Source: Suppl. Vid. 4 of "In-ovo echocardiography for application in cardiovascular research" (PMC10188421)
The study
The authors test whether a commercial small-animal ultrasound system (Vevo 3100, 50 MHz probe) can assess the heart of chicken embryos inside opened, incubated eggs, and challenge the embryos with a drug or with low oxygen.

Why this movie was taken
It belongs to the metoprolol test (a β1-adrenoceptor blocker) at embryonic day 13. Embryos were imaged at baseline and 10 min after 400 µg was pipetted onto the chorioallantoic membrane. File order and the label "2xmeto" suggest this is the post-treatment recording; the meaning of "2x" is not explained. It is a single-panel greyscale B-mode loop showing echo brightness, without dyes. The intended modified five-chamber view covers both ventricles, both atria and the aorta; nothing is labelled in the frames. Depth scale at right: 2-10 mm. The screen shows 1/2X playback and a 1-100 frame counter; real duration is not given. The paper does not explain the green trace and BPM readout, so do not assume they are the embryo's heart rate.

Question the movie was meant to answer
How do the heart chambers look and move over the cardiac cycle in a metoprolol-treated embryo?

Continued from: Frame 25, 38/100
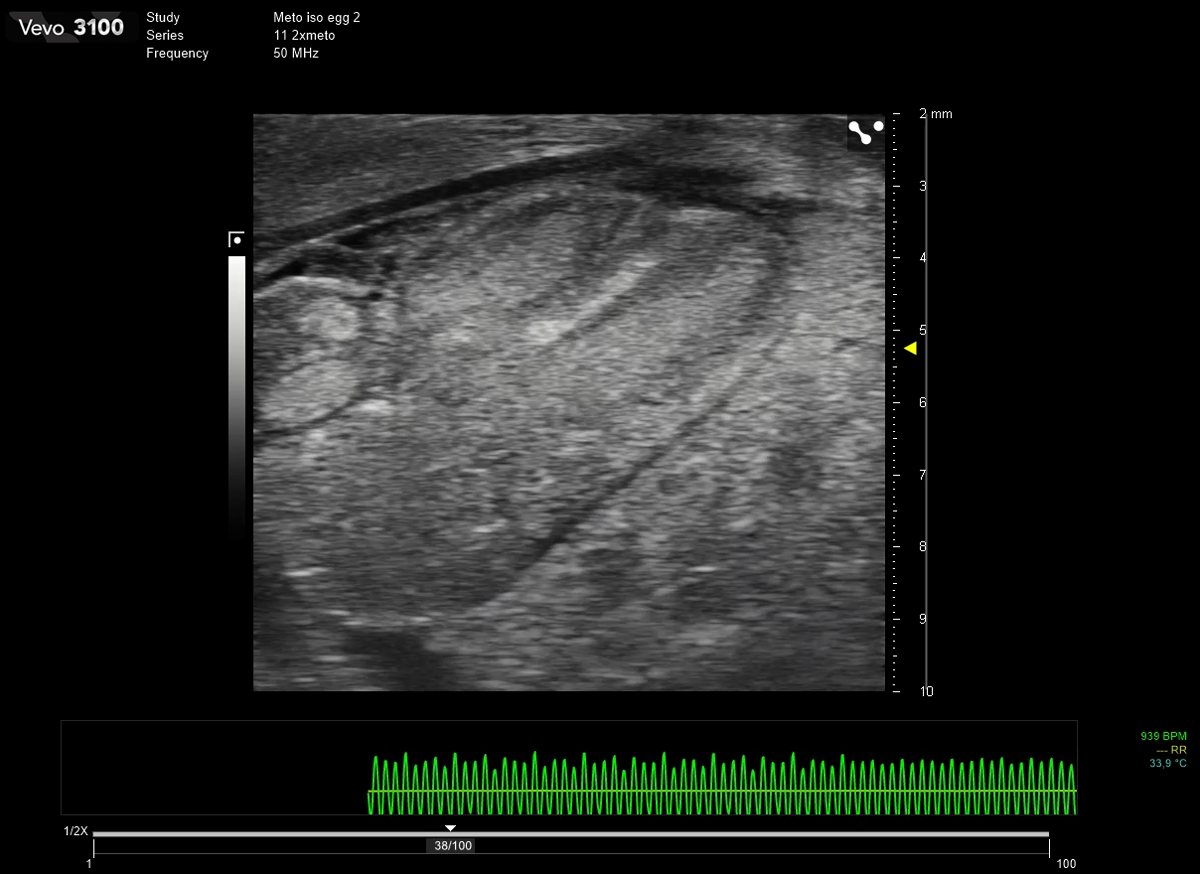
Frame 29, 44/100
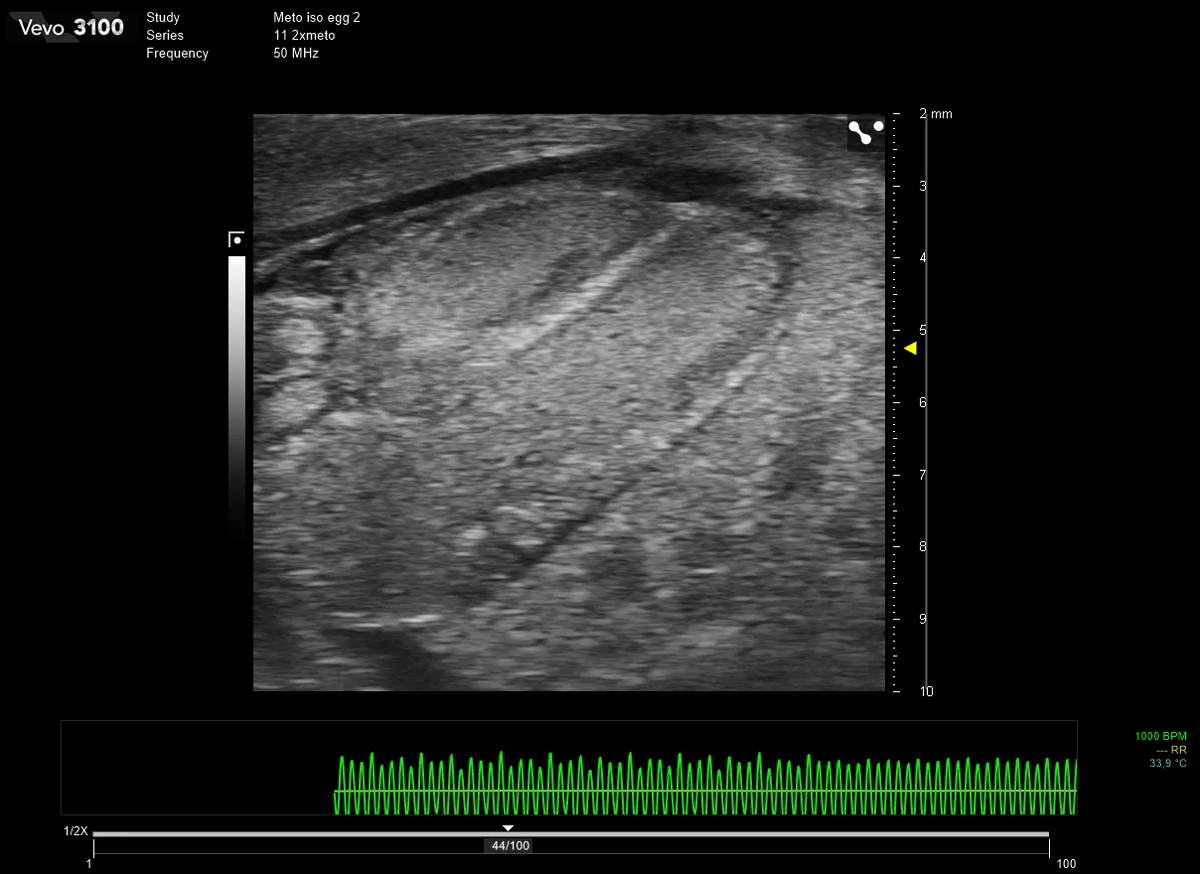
The ventricles have relaxed a second time and entered early filling. They stay contracted to about clock 39; by 41 the dark, crowded muscle in the superficial ventricle is thinning, and by 44 both cavities are broad again. The septum lengthens by about half a millimetre as both ends extend, and the presumed arteries move about 0.4 mm away from the apex while shrinking. As before, calcium reuptake and elastic recoil probably drive this, drawing atrial blood in. Relaxation follows the first by about 28-30 counter units.

At 41-42 the septum is briefly curved before straightening by 44, much as at 13, perhaps because the two ventricles lose pressure slightly out of step, although a shifted plane could mimic this. At 42, as at 13, a faint rounded profile also stands out between the deeper artery and the septum; it may belong to an outflow tract, but no valve leaflets can be identified. The junction echoes brighten again, but show neither valve opening nor atrial emptying.

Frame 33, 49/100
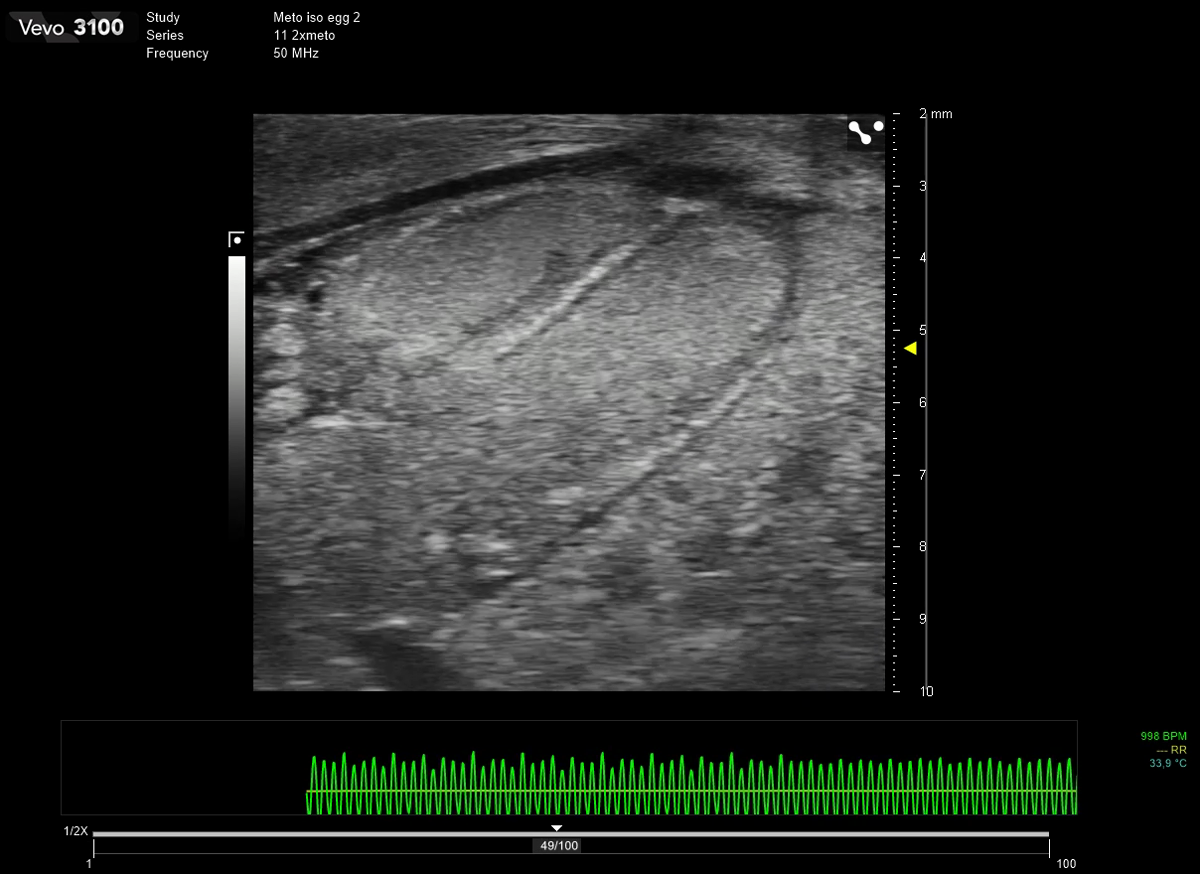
The ventricles go through the late filling step again, probably the second atrial push. From clock 44 to 46 little moves while the filled ventricles take in blood slowly. Then the base shifts away from the apex, fastest at 48-49: the short echoes near the presumed atrioventricular junction travel about 0.5 mm, and the presumed arteries about 0.3 mm. The superficial ventricle widens toward the base and the septum becomes thinner and sharper, while the apex stays nearly still.

This comes 28-29 counter units after the clock-20 step, matching the spacing of the two relaxations, so filling and relaxation keep the same rhythm over these beats. The deep bright border fades again as the junction approaches it, which fits an atrial wall contracting out of the plane, though emptying is not directly visible. The dark line along the deep side also narrows, as a pericardial cleft would if the filling heart pressed into it, but a shifted plane could do the same.

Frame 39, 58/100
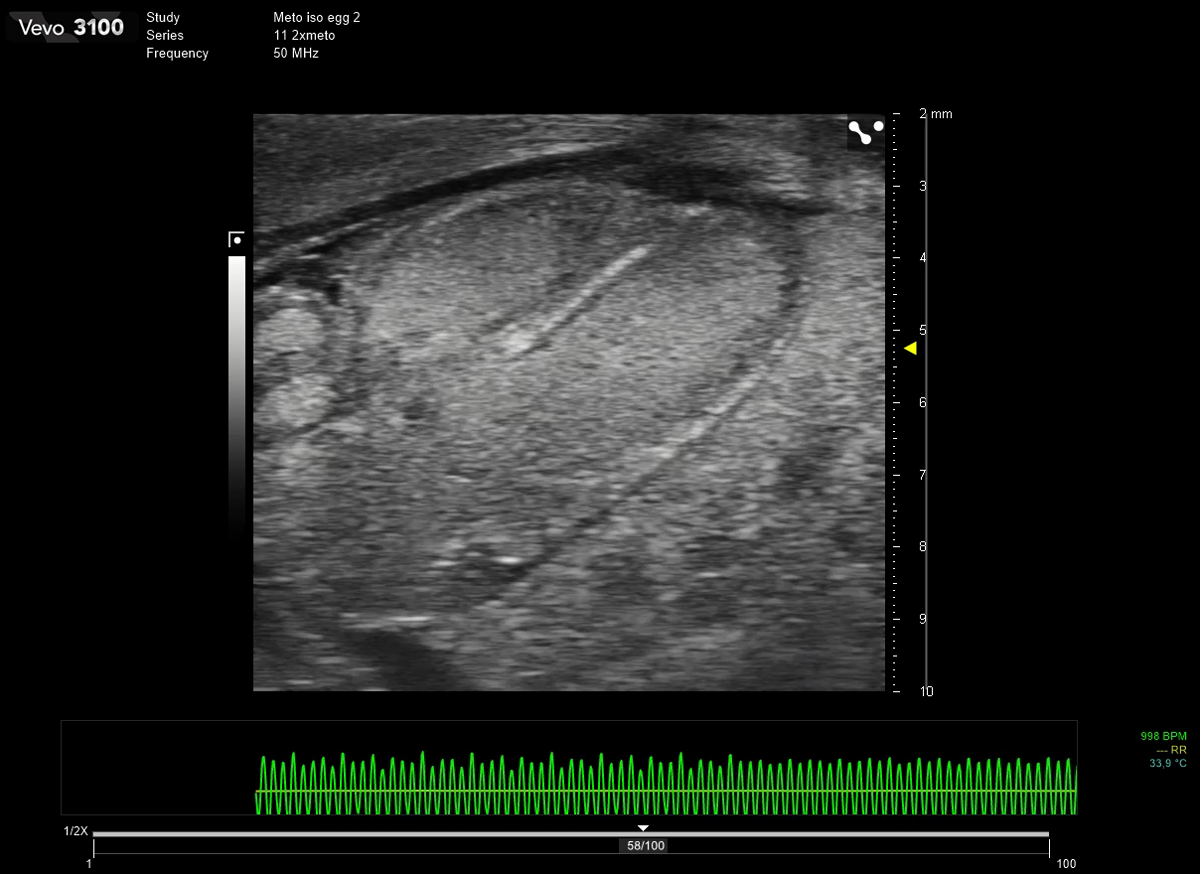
The ventricles finish filling, pause briefly, then begin a third contraction. The late step still has its largest part to run: the presumed atrioventricular junction echoes move another 0.3-0.5 mm away from the apex by clock 51, and the presumed arteries almost leave view. After a short hold to about 52-54 the base starts back and moves fastest at 55-58: the basal edge of the superficial ventricle and the junction echoes each shift roughly 0.4 mm. By clock 58 the bright septal band is shorter with a thick basal end. The arteries look large and round, probably through both early ejection and re-entry into the plane.

This nearly repeats clock 29, supporting a steady beat of about 29 counter units and, probably, regular pacemaker firing and conduction. The deep bright border sharpens again from about 51, before contraction is obvious, as it would if the atrium relaxes first. The dark layer beside the septum is distinct in the full ventricle throughout 49-54, again as septal muscle would be.

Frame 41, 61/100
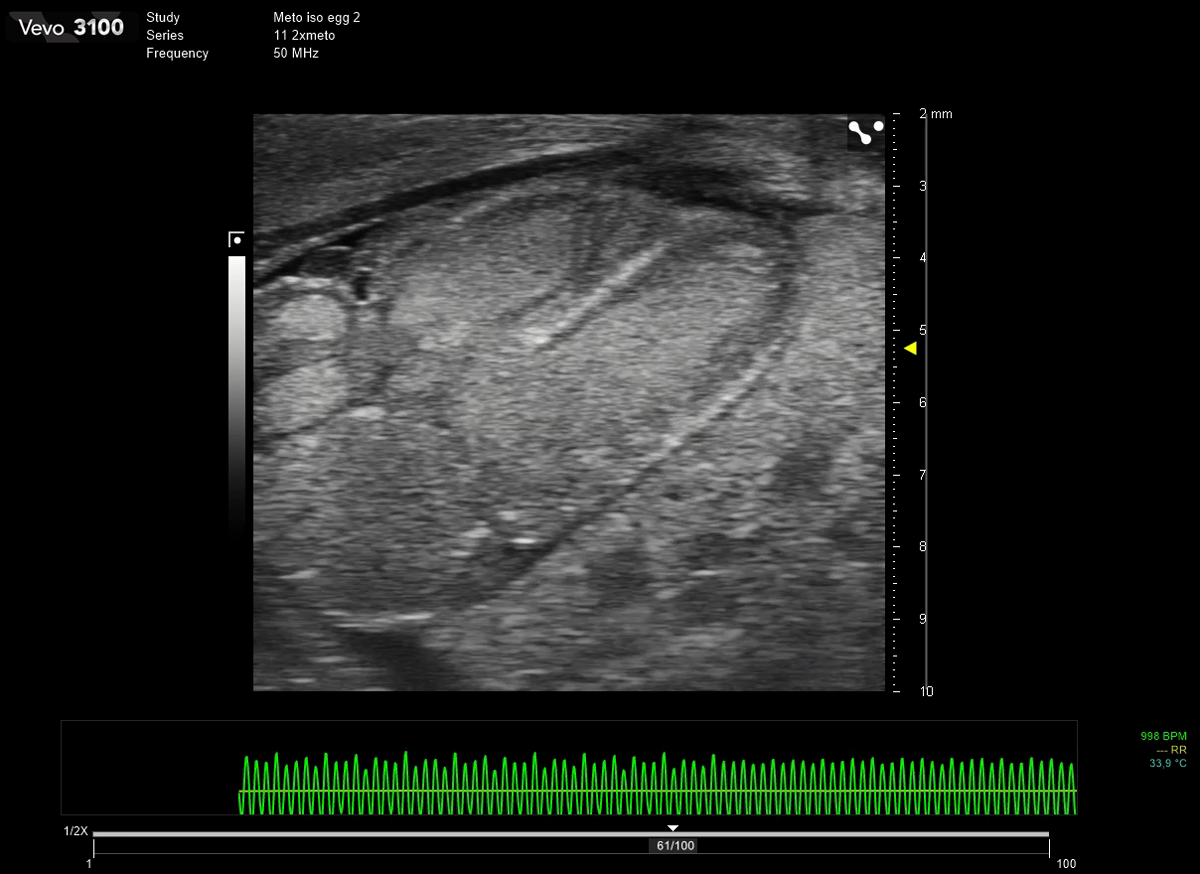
The ventricles drive on through the third contraction, probably in the main part of ejection, 29 counter units after the matching state at clock 32, so the rhythm still looks steady. The base moves about another 0.3-0.4 mm toward the apex, with no clear slowing by 61. The septum mostly shifts with it and shortens little, so at this stage it is probably carried along as the surrounding walls shorten. The apical wall broadens, as thickening myocardium would, though both cavities keep much blood.

The deeper presumed artery enlarges by roughly a third across although it was already largely in view, which cropping cannot easily explain; the shallower one hardly changes. Ejected blood stretching the wall is plausible, but a more oblique slice could produce the same difference.

The presumed atrioventricular junction again draws away from the nearly still deep border, enlarging the rounded, speckled area between them. This repeat strengthens the case that ventricular contraction helps fill the atrium, without showing flow directly.

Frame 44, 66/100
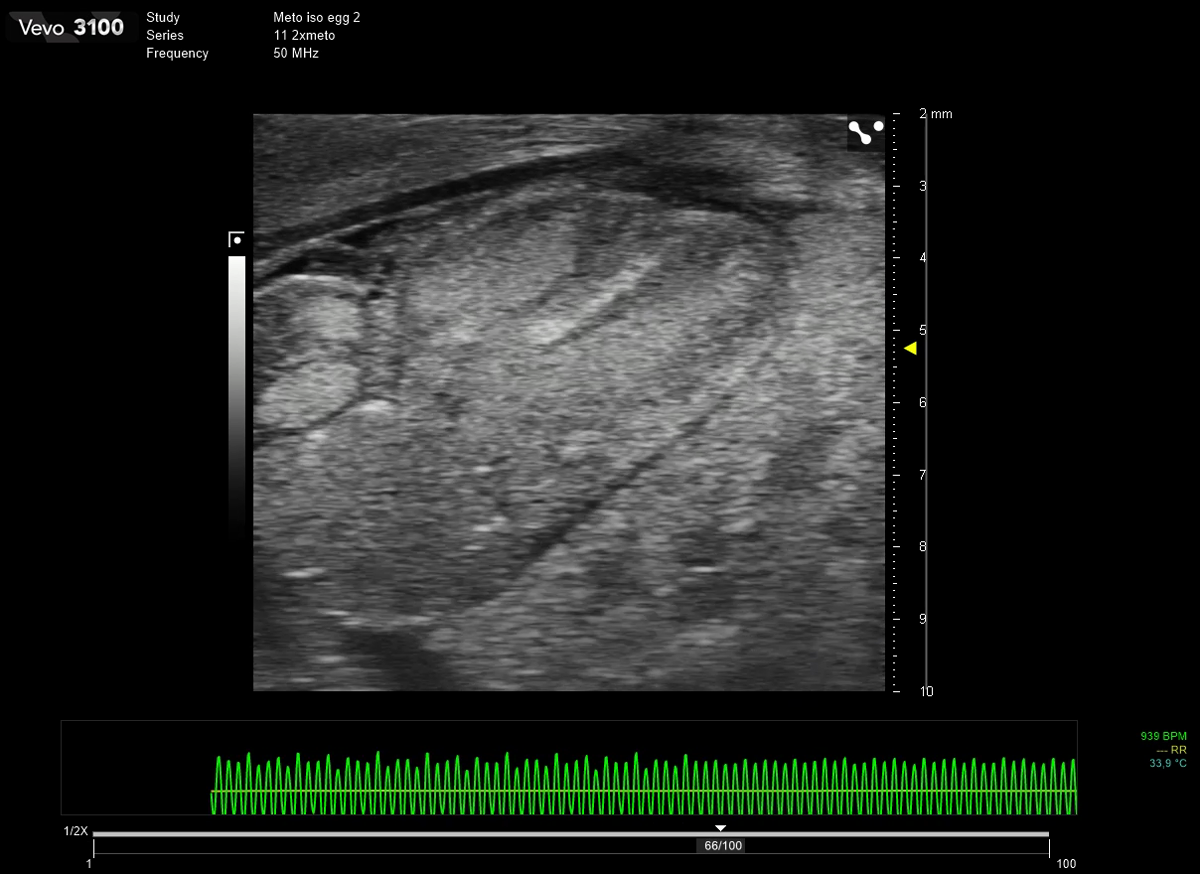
The ventricles finish the shortening phase of this contraction, probably reaching late ejection, with no sign of relaxation yet. The base moves another 0.1-0.2 mm toward the apex by clock 64 and then stops. The septum, which was mostly carried along from 58 to 61, now broadens and shortens slightly, by roughly a tenth or less, and dark, crowded muscle spreads through the superficial ventricle. Myocytes probably still hold tension, with cross-bridges attached, but shorten little. Both cavities keep much blood, though volume cannot be judged from one plane.

This repeats clock 38 about 28 units later. The shallower presumed artery narrows slightly while the deeper stays large. This repeat does not separate elastic recoil from a changing slice, since both would recur each beat.

The dark line along the deep side lengthens almost without moving inward, so it gives weaker evidence of heart narrowing than I suggested. The junction echoes and deep atrial border fade, so atrial filling is again unreadable.

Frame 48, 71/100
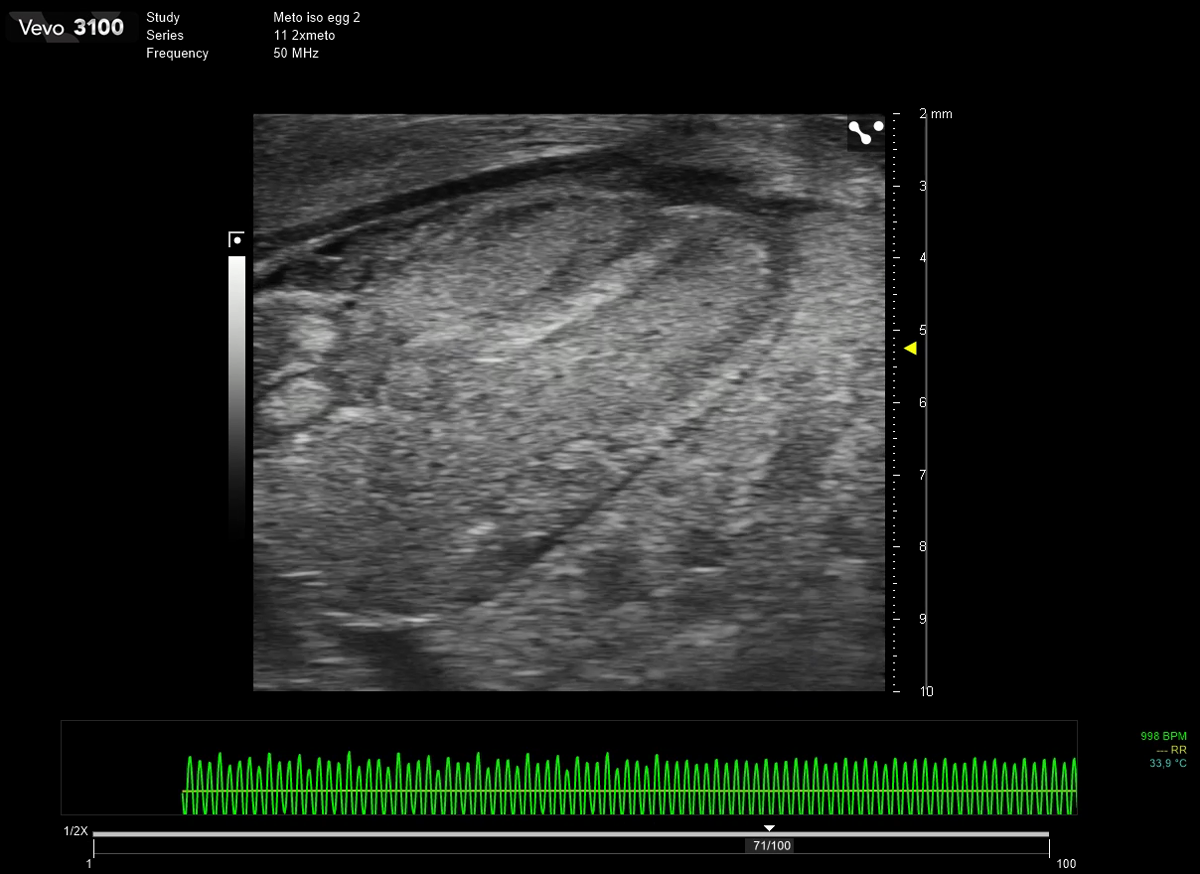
The ventricles relax for the third time and pass into early filling. They still look contracted at clock 67. By 69 the crowded muscle in the superficial ventricle is thinning, and by 71 both cavities are broader and the apical wall is a thinner rim. The septum lengthens by about half a millimetre in two steps: its apical end extends by 69, while most of the basal extension comes from 70-71. Relaxation may therefore not be simultaneous along the septum, though tissue entering the plane could mimic this. The presumed arteries move about 0.2-0.3 mm away from the apex and shrink, as expected when ejection ends.

This follows the second relaxation by about 28 counter units, so the rhythm remains steady. Calcium reuptake and recoil probably drive it again. The rounded profile between the deeper artery and the septum is clear again at 70-71, the same phase as at 13 and 42, which favours a real structure, perhaps part of an outflow tract, over chance speckle. No valve leaflets can be identified. The deep atrial border sharpens without showing whether the atrium is emptying.

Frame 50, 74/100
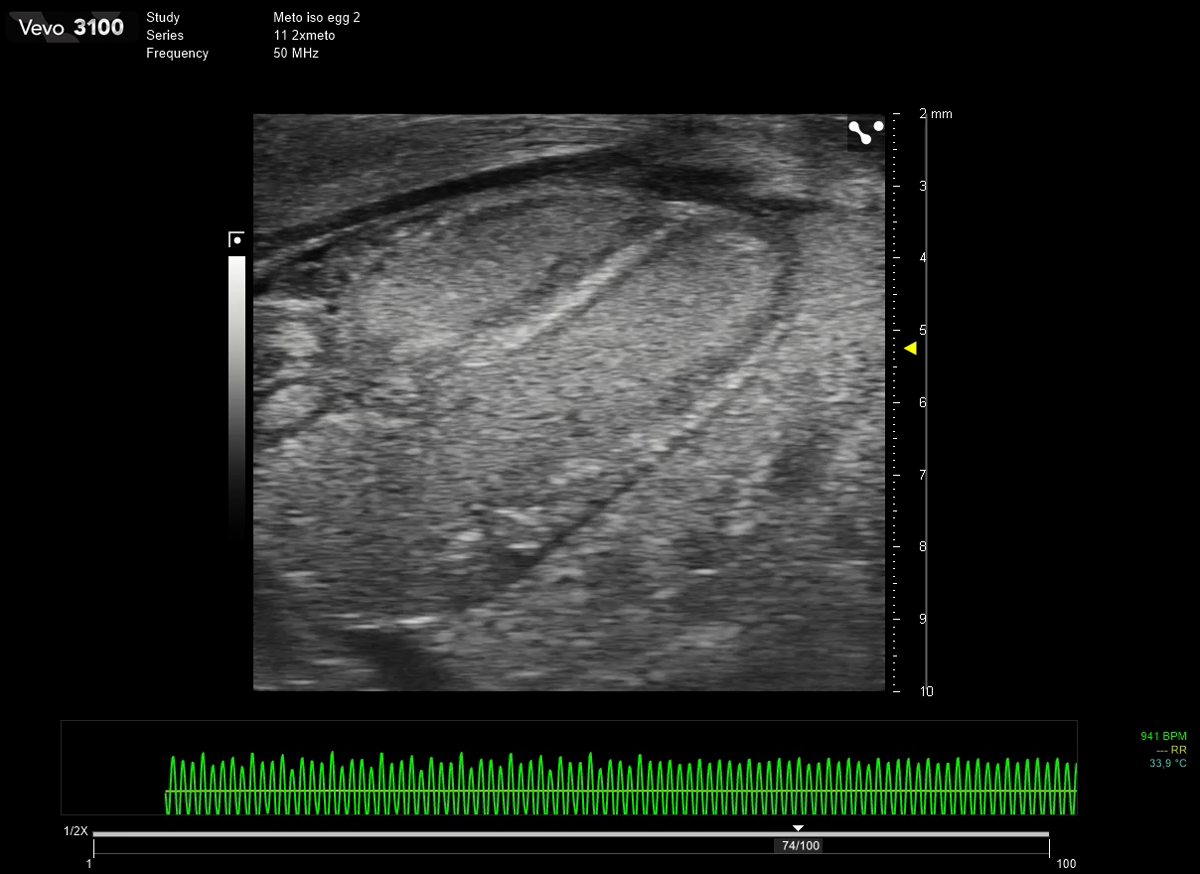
The ventricles keep filling, with early relaxation giving way to a fuller, longer heart. Between 71 and 73 the septum changes from a broad band with a frayed basal end to a slim, sharp line, and by 74 its apical end reaches almost to the wall. Both cavities look more evenly filled with blood, and a dark layer, probably septal muscle, again stands out beside the bright line. Relaxed myocytes are probably being stretched as blood enters from the atria.

The presumed arteries and the junction echoes each move about 0.2 mm away from the apex, without a clear pause by 74. The larger atrial step came later in the previous beat, so this is probably still mostly passive filling.

More short echoes appear at the presumed atrioventricular junction by 73 and persist, as they did at 44. They could be opened valve tissue, or tissue entering the plane. The rounded profile noted at 71 fades, as it did while the heart filled after 13 and 42, so it probably leaves the plane as the base moves away.

